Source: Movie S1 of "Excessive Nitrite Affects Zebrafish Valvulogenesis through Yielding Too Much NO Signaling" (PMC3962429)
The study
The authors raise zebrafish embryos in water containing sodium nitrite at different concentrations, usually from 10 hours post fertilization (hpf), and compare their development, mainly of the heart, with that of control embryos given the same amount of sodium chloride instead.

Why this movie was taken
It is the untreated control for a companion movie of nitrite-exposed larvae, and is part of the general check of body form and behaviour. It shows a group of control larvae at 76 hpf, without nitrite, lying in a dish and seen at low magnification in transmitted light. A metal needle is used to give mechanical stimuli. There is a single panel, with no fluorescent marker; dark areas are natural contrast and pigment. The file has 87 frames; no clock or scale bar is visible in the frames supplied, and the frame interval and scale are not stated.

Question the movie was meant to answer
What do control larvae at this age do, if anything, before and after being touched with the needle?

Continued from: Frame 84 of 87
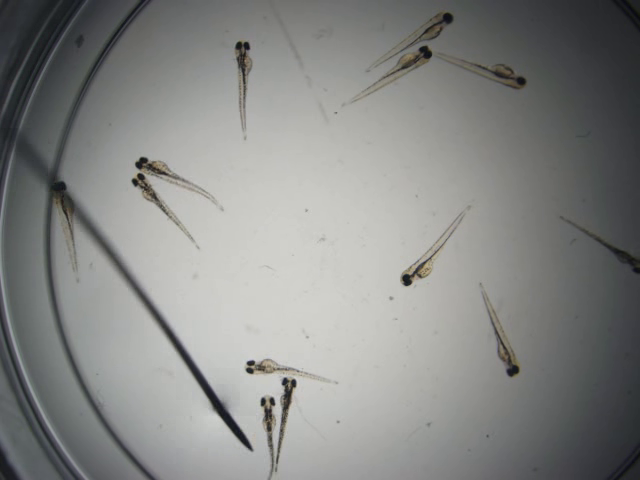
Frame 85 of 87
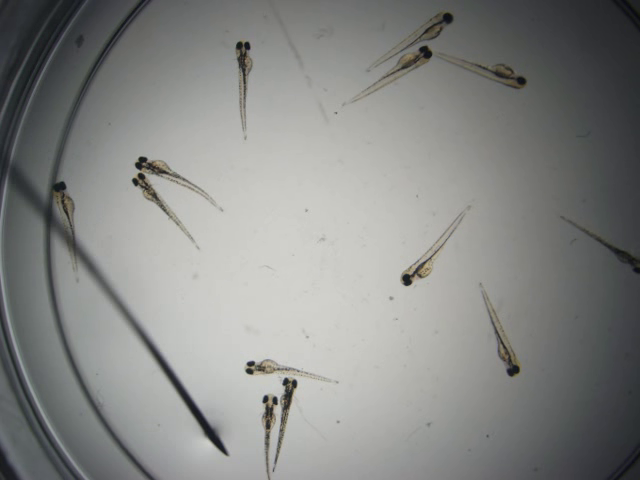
The touched larva's weak bend is already ending, and touch has led to no escape. Its tail goes from a shallow bow to nearly straight, swinging back toward the side the needle left, while its head shifts slightly the other way with no headward progress. That counter-movement of head and tail fits bending muscle relaxing, perhaps with some contraction on the opposite side, and so modestly favours an active flick driven by Rohon-Beard input. However, the needle is drawing farther away on the same side, and the neighbour's tail tip drifts slightly that way too, so water pulled after the metal could also swing the tail.

The farther larva of the back-up pair keeps the curve it formed in the last frame without travelling, so its one-sided contraction either persists or is relaxing slowly. The blurred shaft now crosses the wall larva's tail without displacing it, probably from above. The remaining larvae stay still.

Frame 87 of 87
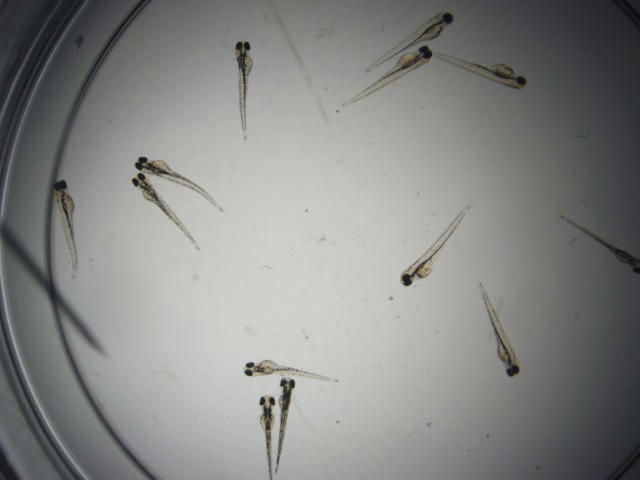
The larvae end almost at rest, with no delayed escape as the needle leaves the water. The last larva touched straightens fully, its head shifting slightly toward the retreating metal and its tail tip the other way without headward progress. Its neighbours turn a little too, so water movement may add to muscle relaxation. The farther back-up larva still holds its tail curve, and the wall larva stays put as the shaft clears it, so neither shows a new bout.

Over the whole movie, these controls swam in brief, weak spontaneous bouts, showing that spinal circuits and muscle worked. Three larvae were almost certainly contacted: two later bent or swam slowly, and the third gave at most a weak flick. Zebrafish of this age usually flee a brisk touch, so slow, gentle pressure probably excited their sensory neurons poorly. Cool water or residual anaesthetic, if used, could also raise the threshold, and brief flicks may fall between frames.

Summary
Thirteen 76 hpf zebrafish larvae show working motor circuits but a weak response to touch. At this age, trigeminal neurons in the head and Rohon-Beard neurons in the trunk normally carry touch signals to hindbrain and spinal circuits, which bend one side of the body and then drive alternating tail beats. Frame interval is unknown, so times are frame numbers.

From frames 1–12, before the needle appears, six of the thirteen bend, roll, turn or creep forward; the wall larva travels almost a third of a body length. Bouts away from the needle tip continue to about frame 84, particularly in the far-side larva and those near the wall. One cluster larva's tail tip curls as the needle passes (29–31), perhaps passively. The needle drags one larva (about 44–50), whose tail curves from 48 and which then swims slowly until 57. It pushes a second (about 60–66), which contracts strongly from 67 to 75, bends again at 77–78, then straightens and rights itself by 81. A third, touched around 81–83, shows only a possible weak flick at 84–85. No larva flees, and distant animals do not startle together.

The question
Before touch, about half of these controls rest while the others make brief, weak spontaneous swims (frames 1–34). After almost certain contact, none makes a visible fast escape. One creeps headfirst about a tenth of a body length (50–57), one thrashes nearly in place (67–78), and one at most flicks its tail (84–85).

The movie answers this partly. Spontaneous movement is clear, and missed frames might hide a flick, but a typical escape should have carried a larva away, and none was. Whether touch caused the later movements is unclear, because bouts also occur untouched and neighbours collide. Contact elsewhere, including frames 23–42, is unproven. In the companion nitrite movie, no larva visibly bends by itself before the needle arrives, and pushed larvae move with the metal and lie straight and still once it leaves. The controls' bends after release are therefore better explained by their own muscle than by the push, and the clearest contrast between the groups is spontaneous movement, not escape.

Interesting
1. The second pushed larva stays arched with a hooked tail over several frames (67–74) with little propulsion. This might be a struggle-like programme rather than an escape, although its blurred head in frame 67 could hide a fast first turn. The bend is almost certainly active; its trigger is uncertain. High-speed video of isolated larvae, with calibrated brisk and slow touches and motor nerve recordings, would separate the two.

2. Activity is uneven: the far-side larva swims repeatedly, whereas the cluster of three barely moves. This could reflect differing arousal or maturity, or local light and water movement. I am confident of the difference here, not its cause. Longer tracking of separated larvae under uniform light, without a needle, would test whether it persists.

3. Larvae often roll between side-lying and back-up during bouts, and the wall larva sinks back onto its side after its first one. In older larvae the resting righting bend fails when the swim bladder is deflated (PMC10006170), so before inflation swimming itself may be what rights the body. This is moderately likely for untouched larvae, while pushing confounds others. Filming bouts before and after bladder inflation, and in otolith-deficient larvae, would test it.

